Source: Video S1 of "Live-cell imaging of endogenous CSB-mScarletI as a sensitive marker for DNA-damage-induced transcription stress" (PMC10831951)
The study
The authors used CRISPR-Cas9 to tag CSB and UVSSA, two transcription-coupled repair proteins, at their own genes in human HCT116 colorectal cancer cells. They measure protein mobility by fluorescence recovery after photobleaching (FRAP), with and without DNA damage.

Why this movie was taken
It gives raw strip-FRAP images of a living CSB-mScarletI knock-in cell, apparently without UV, as the unperturbed condition. Red is CSB tagged with mAID-mScarletI-HA at endogenous level. Only a narrow strip spanning the nucleus is scanned (512 × 16 lines, 561 nm laser), so the frame is a thin band, with areas outside the cell serving as background. Methods: one image every 0.4 s, 5 pre-bleach frames, 2 bleach frames at 50% laser power, then 30 post-bleach frames (about 12 s). No clock or scale bar is visible in the frames seen; how the film's playback maps to these times is not stated.

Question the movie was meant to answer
How does CSB fluorescence in the strip behave before and after the bleach pulse in this cell?

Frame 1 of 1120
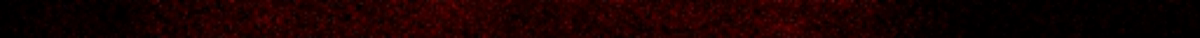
CSB is a SWI2/SNF2-family DNA translocase that, in other work, uses this activity to tell RNA polymerase II stalled at a lesion from polymerase that has merely paused (PMC11381366). When the polymerase stalls at a lesion, CSB binds it more stably and helps bring in the CRL4-CSA ubiquitin ligase, UVSSA and TFIIH, so that the damage is excised and transcription can resume. Without damage, most CSB is expected to diffuse through the nucleoplasm, with only brief binding to polymerase or chromatin. The experiment will test that mobility: a short, strong laser pulse destroys mScarletI fluorescence in the strip, and unbleached CSB from the rest of the nucleus must move in to restore it. Fast, nearly complete recovery would mean mostly free or briefly bound molecules; slow or partial recovery could mean longer binding, or label lost from the whole pool.

At this moment the CSB pool appears intact and unbleached, since mScarletI signal fills the slice of nucleus and falls away at both edges. One side drops to background; beyond the other edge a much fainter patch follows a dip, probably a neighbouring cell or out-of-focus material. CSB is spread broadly, with slightly brighter stretches that could be local enrichment, perhaps in nucleoli, where CSB is also targeted in other cells (PMC6269539), or in transcription-rich regions, though one noisy frame cannot show this. The fine grain is mostly detection noise, as expected for a dim, endogenous-level protein, so it should not be read as repair foci.

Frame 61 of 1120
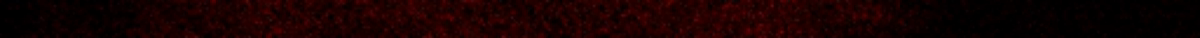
The CSB pool has not yet been hit by the bleach pulse, but its fluorescence may already be slipping. mScarletI signal fills the same length of nucleus, and the scan that has just arrived is about 7% dimmer than the two before it. That is a little more than scan noise, so low-power imaging may be bleaching some tag or pushing it into a dark state; a small focus change would look the same. These scans form the baseline against which recovery will be judged, and a sloping baseline would matter.

Individual molecules are probably exchanging all the time, but a balanced exchange is invisible until bleaching marks one population. The grain reshuffles between scans, which supports the earlier reading of noise rather than repair foci. A broad, brighter stretch toward one nuclear edge persists, so it may be real CSB enrichment, while a brighter patch nearer the middle does not hold up. Each scan is held for about 30 playback frames, so probably only about 0.8 s has passed.

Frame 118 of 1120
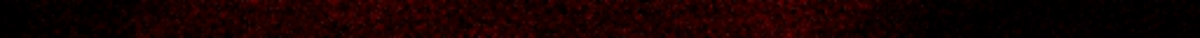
CSB has still not met the bleach pulse, but its mScarletI signal is declining slowly. The new scan is about 10% below the first two, while the signal spans the same length of nucleus with the same fall-off at its edges. The nucleus has not visibly moved sideways, so the loss is probably label bleached, or driven dark, by the low-power scans faster than fresh molecules replace it; a slight focus change is not excluded. Repeated scanning will therefore probably pull against any later recovery.

The grain is replaced once in this interval, as a new scan arrives, yet the brighter stretch near one nuclear edge stays in place. That strengthens the case for a real difference in CSB density there, probably more binding sites or a nuclear subcompartment, although a thicker or better-focused part of the nucleus would look the same. A stable pattern does not mean immobile CSB, since molecules can come and go while occupancy stays constant; only bleaching will separate these. By the estimated timing, about 1.2 s have passed, still within the five pre-bleach images.

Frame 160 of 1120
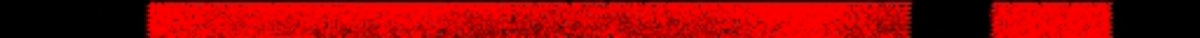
The bleach pulse is now hitting the strip, so CSB inside it is losing its fluorescent label while the protein itself presumably stays in place and functional. The sudden blaze across the nucleus comes from the jump to 50% laser power, which drives mScarletI far harder. It is not CSB accumulating. A separate patch where the signal had been near background lights up just as strongly, and both zones end abruptly where the laser switches off, so brightness here cannot measure CSB abundance. That patch is probably a background control.

Mid-nucleus, the signal is dimmer in later scan lines than in the first ones, which could be mScarletI bleaching during the sweep, but near-saturation makes this uncertain. Bleach depth must be judged once low power returns.

The earlier note expected a step down to mark the pulse; the pulse itself appears as a flare. Its onset after about 150 playback frames fits five pre-bleach images and the estimated timing, roughly 2 s in.

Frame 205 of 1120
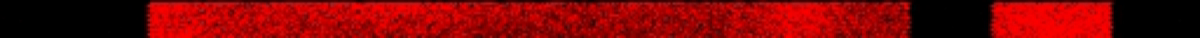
CSB in the strip has now lost a substantial part of its mScarletI fluorescence, because photobleaching outpaces any unbleached CSB diffusing in from the rest of the nucleus. This is probably the second 50%-power scan, about 2.4 s in by the estimated timing. With the laser apparently still high, most of the nuclear stretch is clearly dimmer than in the first pulse scan, which supports reading that scan's line-by-line dimming as real bleaching. Mid-nucleus the signal again falls by about 17% from the first lines to the last, so label is still being destroyed and the pulse has not run out of bleachable CSB.

The separate background patch stays very bright and does not dim from line to line. Its signal is therefore probably not mainly bleachable CSB-mScarletI, though saturation could hide some loss. Loss is uneven: mid-nucleus is dimmest, while the stretch that was brighter before the pulse, near one nuclear edge, stays brighter, as does the opposite end. Differing background or CSB density could explain this. Recovery cannot be judged until low-power scanning resumes.

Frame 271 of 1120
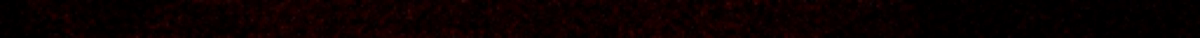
The strip now holds mostly bleached CSB, and unbleached CSB is probably already moving in fast from the rest of the nucleus. With low power restored, the first scan is almost dark, at about 7% of the average pre-bleach mScarletI signal, so the pulse destroyed or darkened most of the label. The nucleus is then no brighter than the faint patch beyond one nuclear edge, where the pulse laser was off and the signal survived. The next scan reaches about 28% along the nucleus, and the present one about 34%. That is a steep early rise whose steps are already shrinking, though not yet a plateau.

A gain of this size within about 0.8 s (estimated) fits diffusing CSB exchanging with dark molecules, as expected for an undamaged cell. Some mScarletI could instead be returning from a reversible dark state, which needs no movement; such recovery is known to inflate the apparent free fraction with GFP and other tags (PMC4169462), and the two cannot be separated here. The earlier brighter stretch is not discernible. The separate background patch no longer stands out, which supports reading its flare as laser-driven background rather than a CSB pool.

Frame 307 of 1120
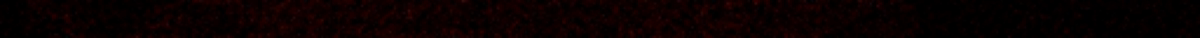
These frames add no new measurement of CSB, so the lack of brightening is not a recovery plateau. The same mScarletI grain persists across the nucleus throughout, with only slight flicker. Independent low-power scans of so dim a protein should reshuffle that noise, as the pre-bleach scans did, so this is one scan held on screen, a little longer than the usual 30 or so playback frames.

In the cell, CSB presumably kept exchanging between the strip and the rest of the nucleus. What this held view does show is partial refilling: the nuclear stretch stays above its flanks, at about a third of its pre-bleach level. Whether the shortfall reflects CSB still on its way, molecules held on chromatin, or label permanently lost from a limited nuclear pool needs later scans.

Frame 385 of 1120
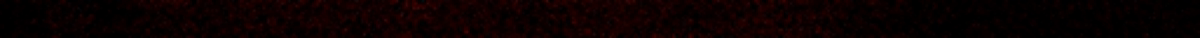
CSB is probably still exchanging between the strip and the rest of the nucleus, but refilling is now slow enough to be barely visible. The mScarletI grain is replaced three times here, giving three fresh scans. The first rises to about 41% of the pre-bleach level from about 34% in the held view before it, and the next two stay at about 40 to 41%, level within noise.

Most of the gain so far therefore came in the first four scans after the pulse, as expected if freely diffusing CSB enters first. A slower remainder could be CSB that binds polymerase or chromatin briefly before moving on. A nuclear pool depleted by the pulse would also cap recovery, as would label lost to repeated scanning, so this is not yet evidence of immobile CSB. No spot persists between scans, so no repair foci are apparent. Roughly 2 s have probably passed since the pulse.

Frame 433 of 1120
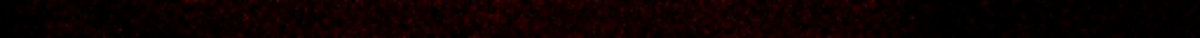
CSB is probably still refilling the strip, slowly, and the clearest sign is at one end of the nucleus. Two fresh scans arrive here, and in both of them mScarletI signal extends more evenly toward that edge and then drops to near-background, where the preceding scan faded sooner. A gain that survives a change of grain is less likely to be noise alone, although video compression can distort signal this faint. Unbleached CSB diffusing in from nucleoplasm beside the strip would explain it, and the edge matches where the nucleus ended before bleaching.

Mid-nucleus stays about level within noise and remains far below its pre-bleach brightness. The fast early gain has therefore given way to a slow phase, which could reflect brief binding to polymerase or chromatin, or a pool left short of fluorescent CSB by the pulse. No spots persist between scans, so repair foci remain unsupported. Roughly 3 s have probably passed since the pulse.

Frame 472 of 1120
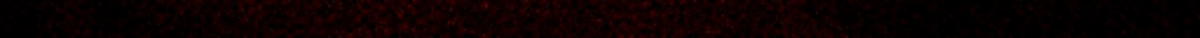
CSB in the strip shows no measurable further refilling here, though unbleached and bleached molecules are presumably still exchanging with the rest of the nucleus. One scan is held for most of the interval, then a single new scan replaces it. Mid-nucleus mScarletI signal stays about level within noise and far below its pre-bleach brightness, which fits the slow phase already described.

The new scan weakens the earlier note's claim of refilling at one nuclear edge, because that stretch fades again. Net inflow of fluorescent CSB should not reverse within one scan, so the gain was probably noise or video compression acting on very faint signal. Slight nuclear movement is possible but not evident.

A single level step cannot separate brief binding from a pool depleted by the pulse; averaging over many scans is needed. By the estimated timing, about 3.4 s have passed since bleaching.

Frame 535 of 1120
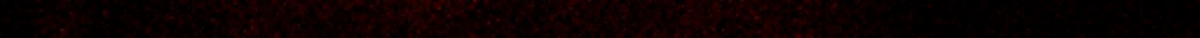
CSB in the strip again shows no net refilling beyond noise, so inflow of fluorescent molecules is now either very slow or nearly balanced by outflow. Two fresh scans arrive, and in both the mScarletI signal spans the nuclear stretch at about the previous level, still far below its pre-bleach brightness. A small mid-nuclear area looks dimmer in both, but with this few photons that is more likely chance or compression than CSB leaving.

The flat stretch adds something to the earlier picture. Freely diffusing CSB should probably cross so narrow a strip within a second or so, meaning most of the free fraction has likely exchanged already, about 4 s after bleaching by the estimated timing. The remaining deficit would then reflect label lost from the whole nuclear pool, CSB bound for longer, or both. A signal from unbleached nucleus outside the strip would help to separate these, and this view does not provide one.

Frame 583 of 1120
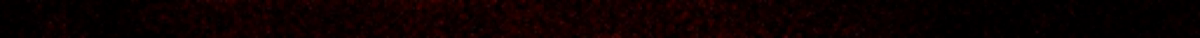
CSB in the strip shows no measurable net refilling over this interval, so the slow or flat phase continues to about 5 s after bleaching by the estimated timing. Two fresh scans arrive, and in both the mScarletI signal spans the nuclear stretch at about the previous level, within noise and a little under half its pre-bleach brightness. Bright specks and dark gaps mid-nucleus rearrange with each scan. That supports reading the earlier small dim area as chance, and again gives no sign of CSB held in repair foci.

A flat level does not prove that exchange has finished. Signal was already slipping over the five pre-bleach scans, so each low-power scan probably costs some mScarletI, and a slow inflow could be offset by that loss. Such imaging loss can by itself mimic an immobile fraction (PMC3415426). A fraction of CSB bound for longer to polymerase or chromatin also remains possible, but comparison with many UV-treated cells would be needed to attribute any shortfall to repair.

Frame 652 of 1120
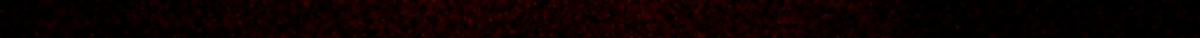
CSB in the strip is probably still refilling, but very slowly, about 6 s after bleaching on the estimated timing, roughly halfway through the planned recovery. Two fresh scans arrive, both at about 46 to 48% of the pre-bleach mScarletI level, compared with about 41% at 1 to 2 s after the pulse. The gain is too small to see between neighbouring scans. In the first, mScarletI brightens slightly in a small area toward one side of the nucleus, but the next scan loses that gain, so it is better explained by few photons than by CSB arriving there.

New protein cannot fill the gap on this timescale, because mScarletI takes about half an hour to mature (PMC7001971). The slow rise must come from CSB that escaped the pulse elsewhere in the nucleus, perhaps delayed by brief binding, or from mScarletI leaving a dark state. The remaining shortfall still fits a depleted fluorescent pool, label lost to scanning, some longer-bound CSB, or all three. Bright specks do not persist between scans, so stable repair foci remain unsupported.

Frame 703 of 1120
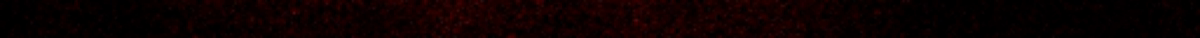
CSB in the strip has crept up to its fullest recovery so far, about 6.5 s after bleaching on the estimated timing. Two fresh scans arrive, both near 48% of the pre-bleach mScarletI level, against about 41% at 1 to 2 s after the pulse. The change between neighbouring scans is within noise, but the drift upward over a dozen scans is not. It comes mainly from the middle of the nucleus, as expected if slower CSB is still exchanging in there. The latest scan also looks marginally brighter near one nuclear edge, but similar gains have reversed before.

A brighter stretch to one side of mid-nucleus is present in both scans although their fine grain differs. That hints at uneven CSB density re-emerging as fluorescent molecules redistribute among the available binding sites or nuclear compartments. If so, sites there are exchanging their bleached CSB for unbleached CSB. Slight nuclear movement or chance could give the same pattern, and two scans are too few to tell. The stretch is broad and diffuse, so it does not suggest a repair focus.

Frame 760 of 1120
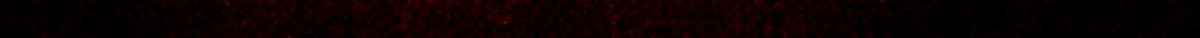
CSB in the strip has stopped gaining about 7 s after bleaching by the estimated timing. Two fresh scans arrive: the first is the brightest since the pulse, by a narrow margin, at about 49% of the pre-bleach mScarletI level, and the next falls back to about 46%. The slow refilling of the preceding seconds is therefore near its limit, with inflow balanced by outflow and by label lost to scanning.

The earlier hint of CSB density re-emerging to one side of mid-nucleus is now weaker. The first new scan is still brighter around there, but the latest is more even, with faint brighter areas elsewhere. A real difference in binding-site density should persist over 0.4 s, so few photons probably explain much of that pattern, though a weak one could be hidden in the noise.

The even, diffuse spread is compatible with mobile CSB having largely mixed through the nucleoplasm. It does not show that all CSB is mobile, because label lost to the pulse and a longer-bound fraction would leave the same shortfall.

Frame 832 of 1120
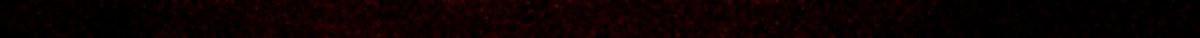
CSB in the strip is no longer gaining about 8 s after bleaching by the estimated timing, and its signal may be slipping. Two fresh scans arrive at about 45% and 44% of the pre-bleach mScarletI level, a little below the peak of about 49% roughly a second earlier. mScarletI remains spread across the nucleus and above the flanks.

The latest scan is the more even of the two, and its faint signal reaches a little further toward one nuclear edge. A similar gain there reversed earlier, so this is not yet evidence of CSB arriving. The hint of denser CSB to one side of mid-nucleus gains no support either, and no spot persists that would suggest a repair focus.

Net outflow of fluorescent CSB is unlikely once the strip has mixed with its surroundings, so a small fall would most simply be mScarletI lost to scanning, or a slight focus change. Any slow release of a small, longer-bound fraction could be hidden beneath it.

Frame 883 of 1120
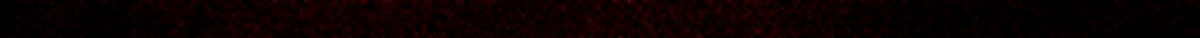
CSB in the strip has lost a little signal, reaching about 42% of the pre-bleach mScarletI level about 9 s after bleaching by the estimated timing. Two fresh scans arrive, and both lie below the peak of about 49% seen some 2 s earlier, a small but consistent fall. mScarletI remains diffuse across the nucleus and above the flanks. The slightly longer reach toward one nuclear edge in the previous note does not last: the signal fades sooner there in the latest scan, so CSB was probably not arriving at that edge.

The likeliest cause is that low-power scanning now destroys mScarletI about as fast as, or faster than, fluorescent CSB exchanges in from a shrinking unbleached pool, in line with the slip before the pulse. A slight focus change is also possible. An almost level signal is what a mobile pool largely mixed with its bleached molecules would give, but a minority held longer on polymerase or chromatin could go unnoticed. No spot survives the change of scan, so repair foci remain unsupported.

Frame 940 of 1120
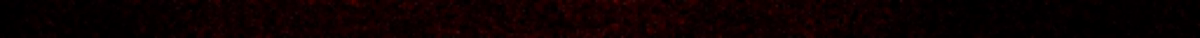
CSB in the strip remains near its steady level, with no net refilling beyond noise almost 10 s after bleaching by the estimated timing. Two fresh scans arrive, and in both mScarletI stays diffuse across the nucleus, above the flanks and well below its pre-bleach level. The first is fairly even and reaches slightly further toward one nuclear edge. The latest looks a little stronger mid-nucleus and weaker to one side, so neither pattern shows CSB moving in a consistent direction.

One bright speck lasts only as long as its scan is held and disappears when the next arrives. It was therefore probably a few photons rather than CSB gathered at a repair site, in keeping with a cell that apparently received no UV.

The shortfall has barely changed for several seconds, which favours lost label over CSB still diffusing in, although slow release of a small bound fraction could stay hidden in this noise.

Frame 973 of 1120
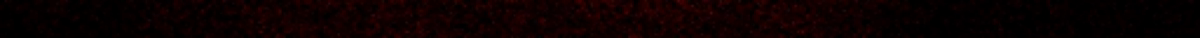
CSB in the strip remains near its steady level about 10 s after bleaching by the estimated timing, with no net refilling beyond noise. Only one fresh scan arrives. In it, mScarletI stays diffuse across the nucleus and well below its pre-bleach level. The side that looked weaker in the preceding scan is now slightly brighter, and the bright specks have changed with the scan, so neither suggests CSB moving or gathering at repair sites.

Mobility itself may have deepened the shortfall. The pulse probably lasted about 0.8 s, long enough for freely diffusing CSB to pass through the strip and be bleached while fresh molecules followed, and the beam also bleaches CSB above and below the focal plane. The pulse could thus have drained much more of the nuclear pool than the strip's area implies. A low plateau is therefore compatible with mostly mobile CSB, although a longer-bound fraction is still not excluded.

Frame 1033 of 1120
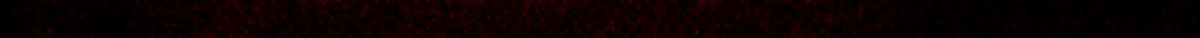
CSB in the strip remains near its steady level almost 11 s after bleaching by the estimated timing, with no net refilling beyond noise. Two fresh scans arrive, and in both mScarletI stays diffuse across the nucleus, above the flanks and at about 42% of its pre-bleach level. The latest is slightly brighter near one nuclear edge, where similar gains have reversed before, and its specks differ from the preceding scan's, so neither CSB arrival nor a repair focus is supported.

Most of the refilling came in the first four scans after the pulse, from about 7% to 41%; a slow further rise to about 49% by 7 s has since been lost again, probably to scanning. In other work, CSB immobilisation after UV is used as a sign of polymerase stalled at lesions (PMC11381366). Any CSB held for minutes would look immobile in so short a recording, adding to the shortfall rather than giving a visible late rise. This film alone cannot separate such a fraction from lost label; comparison with UV-treated cells, with many cells averaged, could.

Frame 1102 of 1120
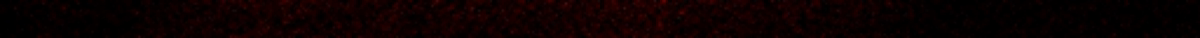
CSB in the strip ends the recording at about 45% of its pre-bleach mScarletI level, close to where the first two seconds had brought it, almost 12 s after bleaching by the estimated timing. Two fresh scans arrive, and in both mScarletI stays diffuse across the nucleus and above the flanks, with no net refilling beyond noise. The latest is slightly brighter mid-nucleus, with a few stronger specks, but it is the thirtieth and last scan after the pulse. Persistence therefore cannot be tested, and neither CSB arrival nor a repair focus is supported.

Across the film, CSB signal slipped by about 16% over the five scans before the pulse, fell nearly to background, returned to about 41% within four scans, rose slowly to about 49% by 7 s and then eased back. The quick return fits a mobile CSB fraction exchanging through the nucleoplasm, though mScarletI leaving a dark state could contribute. The lasting shortfall probably reflects label destroyed by the pulse across much of the nuclear pool and by repeated scanning, with a longer-bound fraction still possible.

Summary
CSB recognises RNA polymerase II stalled on damaged DNA and helps recruit transcription-coupled repair factors. In undamaged cells it is expected mostly to diffuse, with brief binding. FRAP tests this by destroying mScarletI in a strip while the protein presumably remains, so recovery mainly reports unbleached CSB moving in.

The film holds 37 scans (5 before, 2 during and 30 after the pulse), nearly all shown for 30 playback frames; times assume 0.4 s per scan. Levels are displayed, background-corrected nuclear signal relative to the pre-bleach average. CSB was diffuse before bleaching but lost about 16% of its signal from the first two scans to the fifth (frames 1–150). Two high-power scans followed (frames 160 and 205), when the flare came from laser power rather than CSB accumulation. The first low-power scan was at about 7%. Signal returned to 28%, 34% and 41% in the next three scans, crept up to about 49% by 7 s (frames 731–760), then eased back to 42–46% by the end (frame 1102). A mobile CSB fraction probably mixed quickly, while label lost to the pulse and to scanning, longer-bound CSB, or all of these kept the plateau low.

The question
The movie answers this largely for one cell. Before the pulse, CSB fluorescence declines gently (frames 1, 61 and 118). The bleach scans flare and then dim (160 and 205). Afterwards the signal falls almost to background, returns steeply within about 1.2 s, rises slowly for several more seconds (652 and 703), and slips slightly (883) to an incomplete plateau (1102). That sequence is clear, but its interpretation is not. Scan noise prevents a precise rate, imaging loss can mimic an immobile fraction (PMC3415426), and no unbleached part of this nucleus shows how much label the pulse destroyed. The matching UV film also declines before its pulse, by about 14%, yet it recovers to about 68%, more than this cell's 44% over the same late scans. That is opposite to the greater immobilisation the study reports after UV. Its bleach was shallower (first scan about 19%), so one cell against one cell cannot show a UV effect; averaged curves are needed.

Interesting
First, a broad stretch near one nuclear edge was brighter in all five pre-bleach scans and stayed brighter during the pulse, yet recovered only to about 35%, against about 55% mid-nucleus. CSB there may be bound for longer, or the nuclear edge may simply have less unbleached CSB nearby; the opposite edge also recovered poorly. Confidence is moderate in the pattern and low in the cause. Whole-nucleus imaging with DNA, nucleolar (CSB is targeted to nucleoli in other cells, PMC6269539) and RNA polymerase II markers would test it.

Second, the plateau stayed low despite the quick early return. Mobile CSB may have passed through the strip during the roughly 0.8 s pulse and been bleached, draining the nuclear pool, and later scans probably removed more label. The shortfall is well supported, its cause much less so. Whole-nucleus images before and after the pulse, shorter pulses, dimmer scanning and longer recordings would separate lost label from bound CSB. Blocking transcription would test polymerase-dependent binding.

Third, the early gain could include mScarletI leaving a dark state, making CSB look more mobile, as shown for GFP and other tags (PMC4169462). This is only a possibility. Bleaching the whole nucleus, or fixed cells, would expose recovery that needs no inflow, and a HaloTag version would provide an independent check.

